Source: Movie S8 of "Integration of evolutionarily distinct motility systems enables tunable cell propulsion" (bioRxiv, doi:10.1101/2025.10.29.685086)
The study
M. xanthus has two surface motility systems: A-motility (gliding, using focal-adhesion-like complexes that contain AglZ) and S-motility (twitching, using type IV pili at the leading pole). The authors image and track single cells to ask how the two systems are used within individual cells.

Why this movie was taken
It shows a field of A⁺S⁺ cells (both systems intact) expressing AglZ-YFP, in a chitosan-coated microfluidic chamber with 0.9 mM CaCl₂. Panel A: AglZ-YFP by TIRF (grey), which shows AglZ clusters near the surface. Panel B: phase contrast of the same field. Panel C: tracked trajectories of the leading pole, lagging pole and centre of each cell, with track colour coding time; the coloured rods are probably the segmented cells (not stated). Pili are not shown. One image every 4 s, clock 0 to 996 s, played at about 50× real time. No scale bar is printed.

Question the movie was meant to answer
How do the leading pole, centre and lagging pole of each cell move relative to one another, and what do the AglZ-YFP clusters look like in the same cells?

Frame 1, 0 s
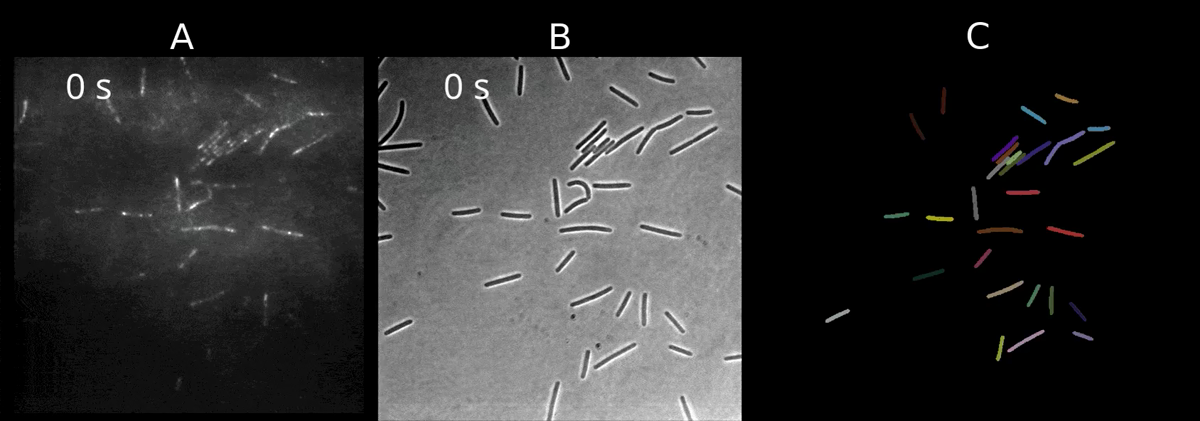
Each rod here is a *Myxococcus xanthus* cell carrying two engines. In other work, the small GTPase MglA directs assembly of AglZ-containing Agl–Glt complexes at the leading pole. Proton-powered motors drive these complexes rearward, and where they grip the substrate they stay fixed while the cell glides forward; MglB helps dismantle them near the lagging pole. Type IV pili instead extend from the leading pole, attach and retract, pulling from the front. Reversals exchange the poles' roles. Gliding thrust is spread along the body and pilus pull acts at one end, so comparing the poles and centre could show how a cell combines them, though pili are invisible here.

At time zero the cells lie flat on the chitosan, mostly as separate, nearly straight rods, with one small group aligned side by side and one cell bent into a hook, showing how flexible the envelope is. AglZ-YFP already forms discrete clusters in many cells, often several along one body as well as near the ends, so gliding complexes have probably assembled. Whether they are engaged, and which pole leads, cannot be read from a still. Fainter clusters in outlying cells may reflect uneven TIRF illumination. No trajectories exist yet, and the hooked cell is not among those segmented.

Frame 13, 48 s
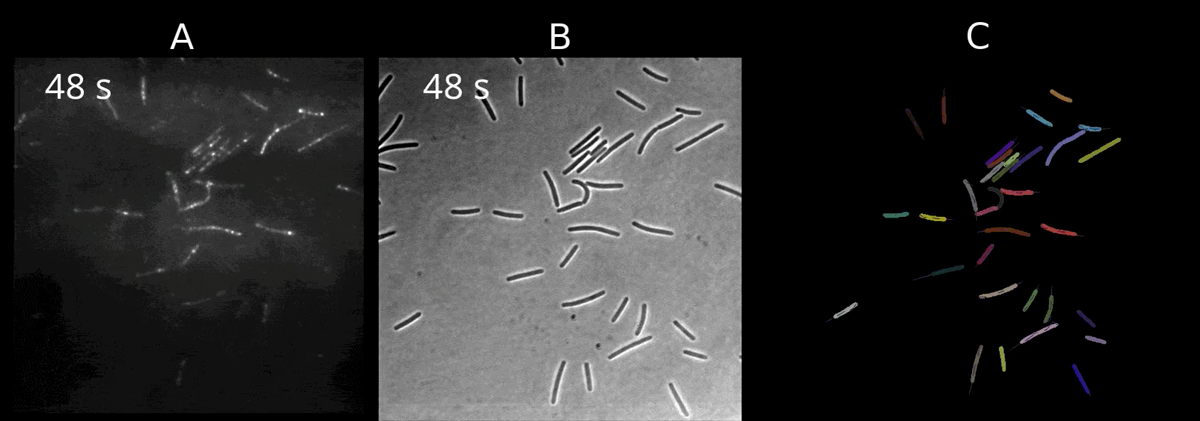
The cells are gliding, and at least some AglZ complexes behave as engaged adhesions, settling a question the still could not. In the shorter cell beside the hooked one's neighbour, away from the cluster of aligned cells, the brightest AglZ-YFP cluster starts at the leading pole and stays nearly fixed on the substrate while that pole slides past it. In a longer cell moving the same way, a cluster likewise holds its place until the lagging pole has nearly caught up. Motors probably push these anchored complexes rearward relative to the body, driving it forward.

Speeds differ: one isolated cell advances over half its length in 48 s, while many others move much less, in various directions, arguing against flow or stage drift. Its straight track gives no sign of jerky pulling, but pilus contributions cannot be excluded. The hooked cell advances along its own curve, lower end first. It has a notch near mid-length, probably a division constriction that also acts as a hinge; segmentation now splits the cell there, so its pole tracks are unreliable.

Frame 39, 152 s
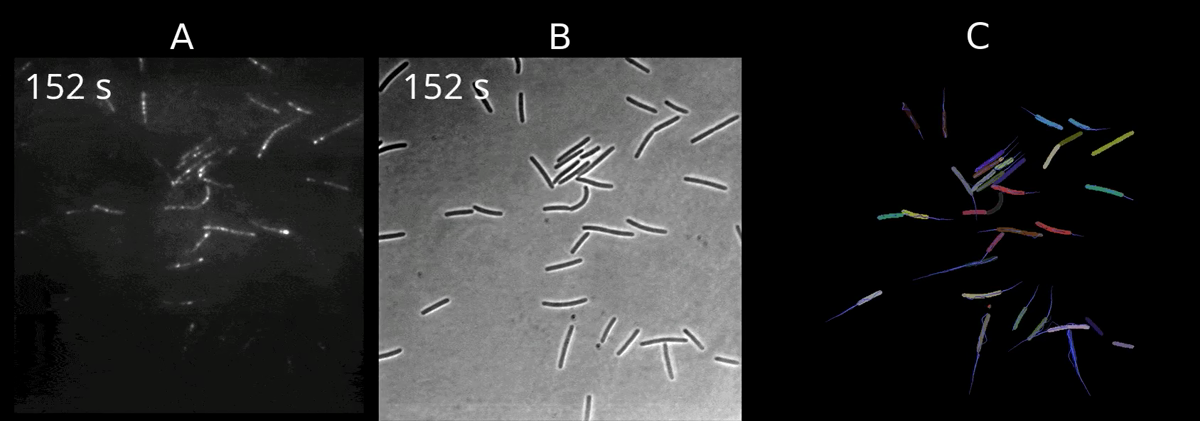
The cells keep their direction, and I see no clear reversal, so most have probably kept the same leading pole since the start. The fast isolated cell advances about another body length along a smooth path, as sustained gliding would predict. The cells in the aligned group creep only a fraction of a length, so speed still differs widely between cells with the same two engines.

Crowding now redirects some of them. Lower in the field, one curved cell meets the flank of a longer one and turns onto the path that cell is vacating, while another stops short against the same cell, forming a T. The long cell meanwhile swings as it advances, so its poles do not retrace one line; contact forces or an off-axis pilus pull could both do this.

AglZ-YFP is changing ends in one central cell, the longer cell whose cluster was anchored earlier. As this cell slows, moving only about 0.16 of its length since 48 s, AglZ builds up at its lagging pole while the leading pole has lost about half its starting signal. The rear has drawn up to nearly stationary clusters there, so they may be spent adhesions, or AglZ may be gathering for a switch of polarity.

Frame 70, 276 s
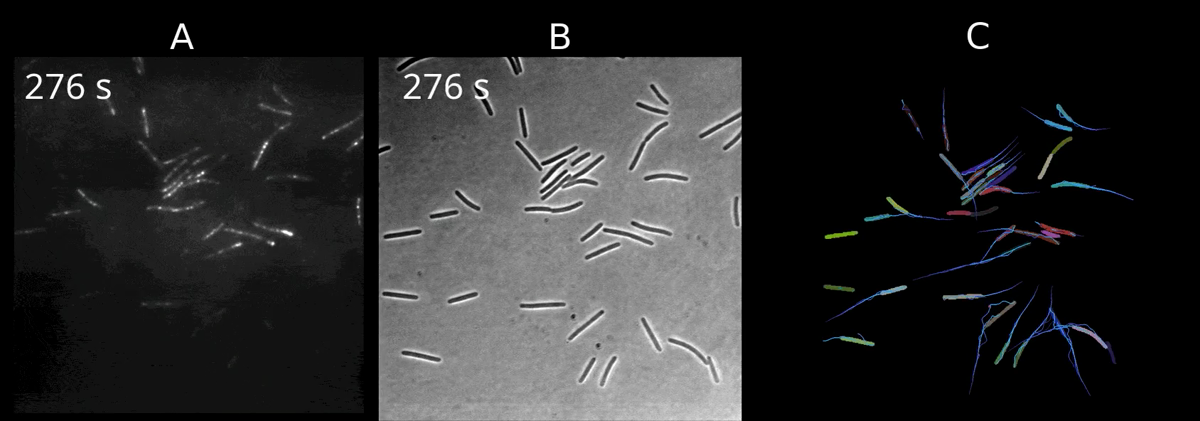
One cell now reverses: the central cell that was slowing with AglZ-YFP massed at its lagging pole. It stalls from about 190 to 245 s, then moves off the other way, covering about 0.15 of its length by 276 s with that bright pole in front. AglZ thus collected at the future leading pole before motion switched, as expected if polarity flips first; contact with the long cell drawing alongside could have contributed. In that long cell AglZ-YFP is bright near the leading pole as it still advances.

Collisions elsewhere mostly redirect cells rather than stop them. The cell stalled in the T gets past as the long cell advances off it, then continues on the far side, so its stall was probably steric blocking rather than loss of drive. Near the upper edge, two oncoming cells meet and slide past, one swinging to a steeper angle.

The hooked cell is now nearly straight: its front advances while its rear half swings into line. Thrust or pull on the front, plus elastic recoil of the envelope, could explain this. A lower cell turns sharply beside a speck of debris, and its pole tracks separate; an obstacle or an off-axis pilus could do that.

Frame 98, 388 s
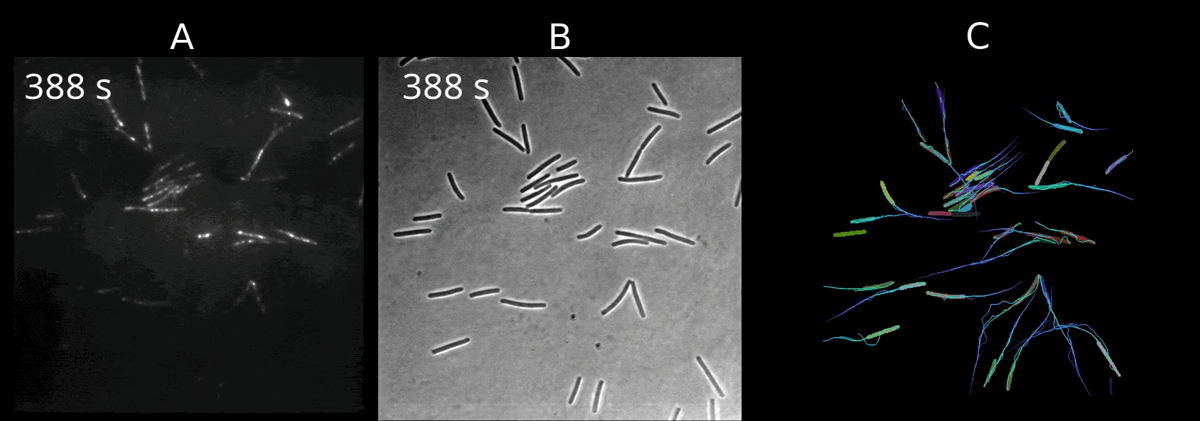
Reversals are now common. The central cell that turned near 250 s runs on steadily the new way for about 0.7 of a length; its polar AglZ-YFP dims while spots line the body, fitting a pool at the new front feeding gliding complexes. The short cell that had been pressing against the rear of the long central cell backs away from about 336 s, a lower cell turns back at about 360 s, and the smaller of the upper-edge pair at about 365 s. In that small cell AglZ vanishes from the front and builds into one bright cluster at the rear while the cell stalls, before it moves. A curved cell on the left, touching nothing, stops near 376 s as its AglZ cluster jumps from the leading to the lagging pole within about 30 s. In earlier work AglZ clusters also disperse at reversal and reassemble from the new leading pole (PMC2907295).

Near the lower left margin, a cell's leading pole turns aside by about 300 s with no neighbour touching it; the body bends briefly, then straightens on the new heading. An off-axis pilus pull could do this, but so could a bias in gliding thrust. Elsewhere two leading poles meet, forming a V. The once-hooked cell glides on, now straight, so its bend was elastic rather than fixed.

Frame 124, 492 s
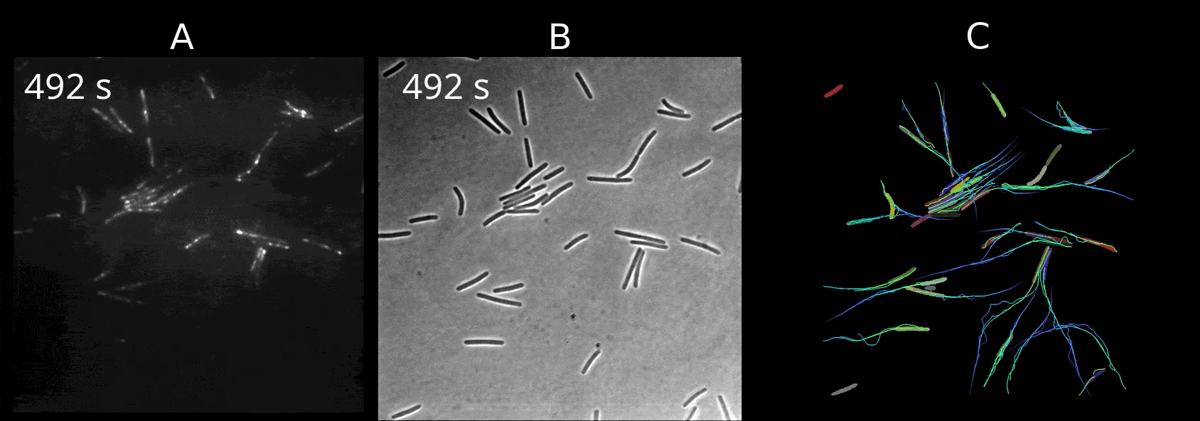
The cells that stopped or turned now run the new way, so these were true polarity switches. The curved cell on the left retraces half a length with its bright AglZ-YFP cluster in front, a cell that had entered from the left edge backs out about 0.7 of a length from about 390 s, and the lower cell covers more than one length.

The long central cell is next. It slows, stands still at about 440 to 465 s and begins to edge backward by 492 s, while AglZ-YFP brightens at what had been its rear. Cells press along its flank, so contact may have triggered this, or polarity may have switched on its own schedule.

Meeting another cell does not force a reversal. At upper left, a cell that has headed outward from the group since the start slides past two cells coming toward it, and all keep their headings. At lower left, oppositely moving cells also slide past side by side.

The lower V of converged cells advances about a length and closes into a nearly parallel pair. Each rear swings in behind its front, so the flexible bodies align while both cells keep driving. The pair, carrying several AglZ-YFP clusters, now meets the flank of the central cells.

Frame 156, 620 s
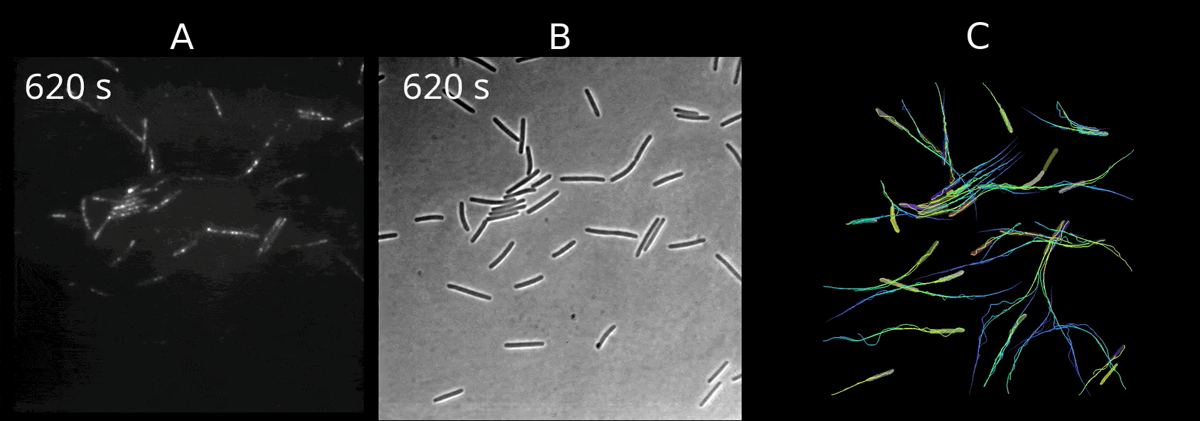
The crossing at the centre now clears because the two cells blocking it glide apart. The long cell, now reversed, moves off one way while its neighbour slides the other, and the near-parallel pair, held at their flank until about 556 s, then passes through the gap by about 600 s. Prompt resumption suggests that drive was maintained during the stall, as in the earlier T.

In the long central cell, the brightest AglZ-YFP cluster stays at the new leading pole and advances with it for more than half a body length. Unlike the early anchored clusters, it is probably a polar pool feeding new gliding complexes, although rapid replacement at the pole would look the same.

The slow cell at the left margin reverses with nothing touching it. It has stood almost still since about 450 s while AglZ-YFP gathered at its rear; near 600 s it sets off toward that end, covering about 0.2 of its length by 620 s. At the aligned group, one arriving cell bends against the mass, and the lowest cell, the once-hooked one, swings its front half outward about its notch to meet the curved cell returning beside it, making the group more disordered.

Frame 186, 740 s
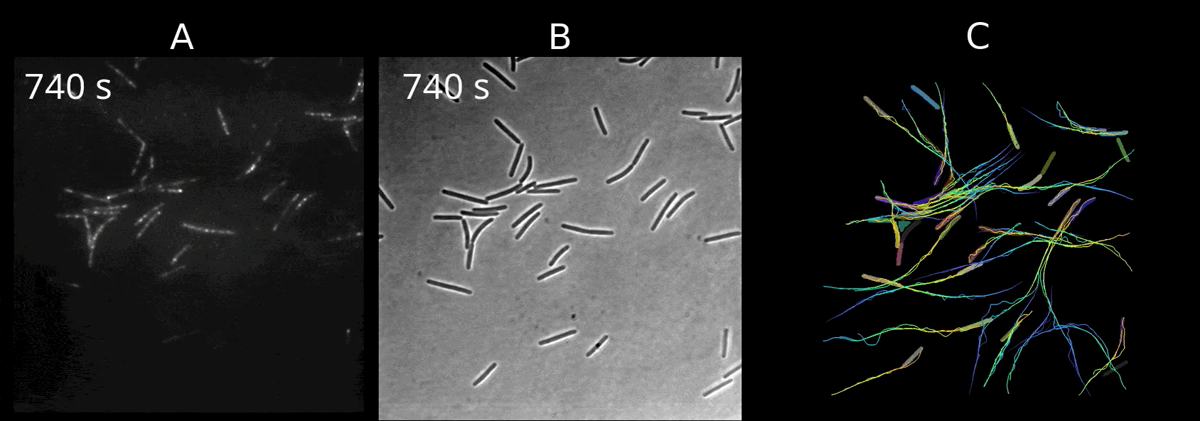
The long central cell glides on at a nearly steady pace, about half a body length, while its AglZ-YFP changes pattern. The bright leading-pole cluster fades and smaller spots line the body by 740 s. This fits a polar pool feeding complexes along the cell, although a change in contact with the TIRF field could contribute. Speed evidently does not depend on one bright polar cluster.

The long S-shaped cell above it barely moves yet keeps AglZ-YFP clusters near one bend, so stationary clusters need not mean productive thrust. It is notched near mid-length, where segmentation flips between one and two bodies; it is probably constricting to divide, and halves pulling against each other could hold it back, but no separation is seen.

At the group's left edge, the cell that had just reversed comes in and joins, while another pushes outward. The curved cell and the notched, once-hooked cell meet in a Y, and with the cells above enclose a triangular gap, which segmentation wrongly fills as a cell. Beside the group, two oncoming cells draw alongside each other. The pair released earlier continues forward, now staggered because its members advance independently.

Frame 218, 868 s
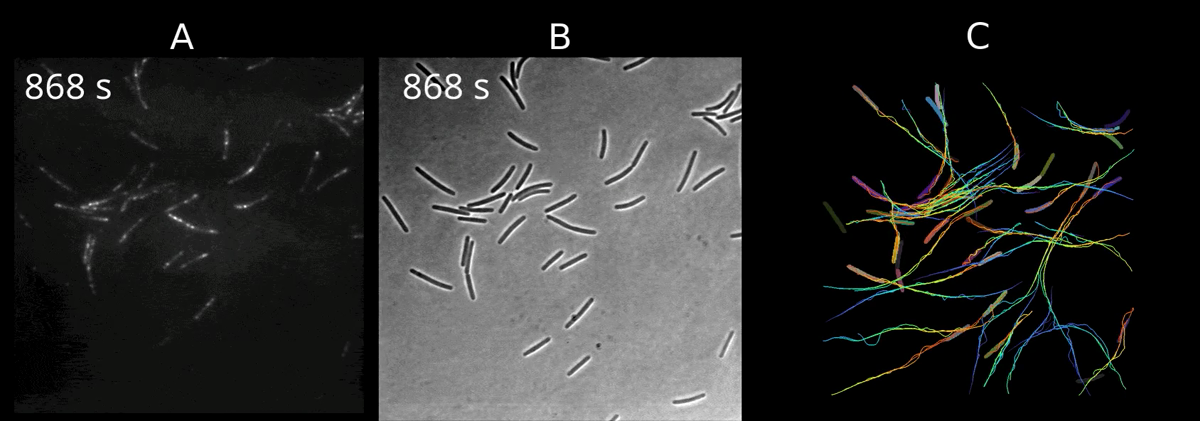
The aligned group now loosens as its members drive outward. At its left edge, the two cells that formed the Y, the curved cell and the notched, once-hooked cell, glide away together. The two arms close side by side and the triangular gap opens out, while the upper cell there leaves in another direction, its front curving. Contact therefore does not hold these cells permanently, though what sets each exit angle is unclear.

The two oncoming cells beside the group slide past each other and separate without reversing. By contrast, near the lower right edge a cell more than a body length from its neighbours reverses at about 804 s and covers half a length back, so a switch needs no contact. At upper right the staggered pair diverges into a V, while more cells gather at the field's edge.

The long central cell advances about 0.4 of its length, its front bending until it nears the rear of one of those passing cells. AglZ-YFP is bright again at its leading pole by 760 s, so the earlier fading was transient, not a lasting redistribution. By 868 s several clusters line the bend, suggesting that a polar pool and complexes along the body can coexist while it glides.

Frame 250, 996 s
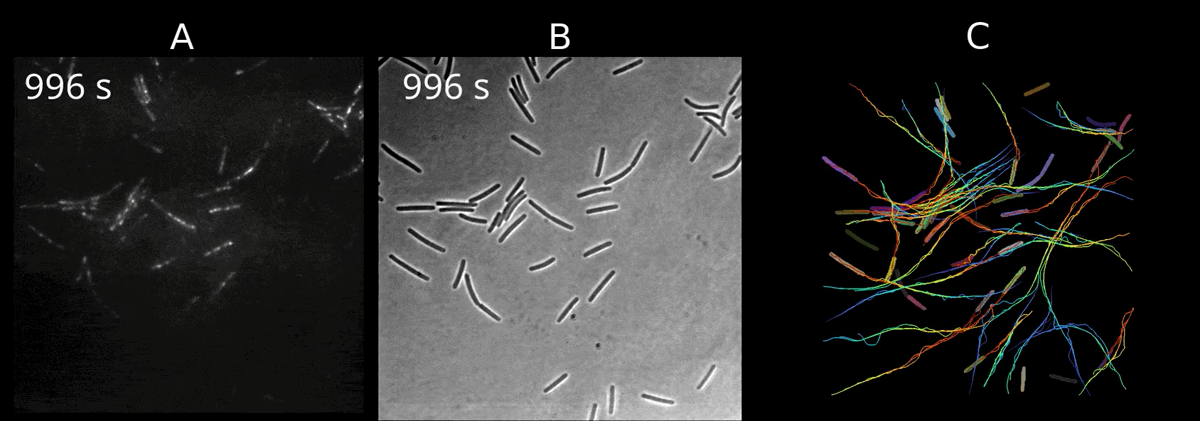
The aligned group keeps dispersing by each cell's own drive. Its leftmost cell glides out in near single file ahead of another, while the upper deserter continues away along its heading. The remaining right-hand cells advance at a steeper angle as a staggered, parallel bundle, and the long central cell's front runs up beside it. Lower left, the curved cell and the once-hooked cell diverge: the latter bends at its notch as its front half veers away, and its rear follows, the halves still joined.

Oncoming cells again pass, including the pair right of the group, so contact alone rarely switches polarity here. One slow cell below the bundle, well past its earlier encounter, stops near 908 s as AglZ-YFP fades from its front and a spot appears at its rear; it has backed up only about 0.14 of its length, a probable reversal. At upper right, one member of the V reaches the edge crowd.

Several AglZ-YFP clusters persist along the long central cell, the brightest staying roughly in place as the body slides forward, which fits engaged adhesions. The S-shaped cell brightens near its lower end yet hardly moves, again separating cluster intensity from speed. Most pole tracks still follow similar paths, diverging mainly at bends. This suits distributed gliding thrust, but how much pili contribute remains unresolved.

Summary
*Myxococcus xanthus* cells glide by gripping the substrate with AglZ-containing Agl–Glt complexes, and pili, unseen here, may pull the leading pole. By 48 s, some AglZ-YFP clusters stay almost fixed while bodies slide past, as engaged adhesions should; the long central cell shows this again by 996 s. Other clusters ride with the leading pole, as in that cell from 492 to 620 s, and probably mark a polar pool.

Reversals are common: at least nine cells turn back, at about 250, 336, 360, 365, 385 (two cells), 460, 600 and 804 s, and one more probably near 908 s. AglZ-YFP moves to the future leading pole around the stall.

Speeds differ widely: some cells cover several lengths, while the S-shaped cell barely moves. Flexible bodies bend and recover; the hooked cell, notched as if dividing, is nearly straight by 276 s. Collisions mostly redirect or briefly block cells, and the T and the central crossing clear with prompt resumption. The aligned group loosens between 740 and 996 s.

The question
Largely answered for the poles. In cells that keep direction, the two poles speed up and slow down together (20 s speeds correlate at 0.63 to 0.99), the leading pole at most about 13% faster, and the lagging pole mostly retraces its path to within half a cell width. They separate at swings, by up to about a quarter of a length, when a front turns and the rear follows late. In the companion Movie S9, gliding-only cells leave smooth tracks while cells with pili show kinked ones, so pili could cause such swings; this movie cannot assign them.

AglZ-YFP forms several clusters per cell, some nearly fixed (48, 996 s), others at a pole. Uneven TIRF signal leaves the lower cells, including some with well-separated tracks, too dim for close comparison, and segmentation errors spoil others.

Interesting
1. AglZ-YFP builds up at the rear while a cell stalls, and the cell then leaves rear first (central cell by 250 s, small upper cell by 365 s, left cell by 600 s). Earlier work shows AglZ reassembling from the new leading pole, and proposes that its accumulation at the rear can itself trigger reversal when MglA cannot cycle (PMC2907295). Confidence: high for the order in these cells, low for cause. Test: co-image MglA and MglB, and repeat in *frz* mutants.

2. Contact neither forces nor is needed for reversal. Many oncoming cells pass without turning, while the curved left cell and a lower-right cell reverse with no neighbour touching. Others turn beside neighbours, so contact may still favour switching. Confidence: moderate. Test: score contacts by geometry against isolated cells.

3. AglZ-YFP brightness is a poor guide to speed: the S-shaped cell keeps clusters yet hardly moves, and the brightest poles belong to stalled cells. Its clusters may be unengaged, or its two halves opposed. Confidence: moderate. Test: co-image a Glt protein, with traction-force and membrane imaging.

4. A leading pole turns with no neighbour touching it (about 300 s). An off-axis pilus pull or biased gliding thrust could steer it. Confidence: high for the turn, low for the cause. Test: label pili, and compare turns in cells lacking *pilA* or *aglZ*.

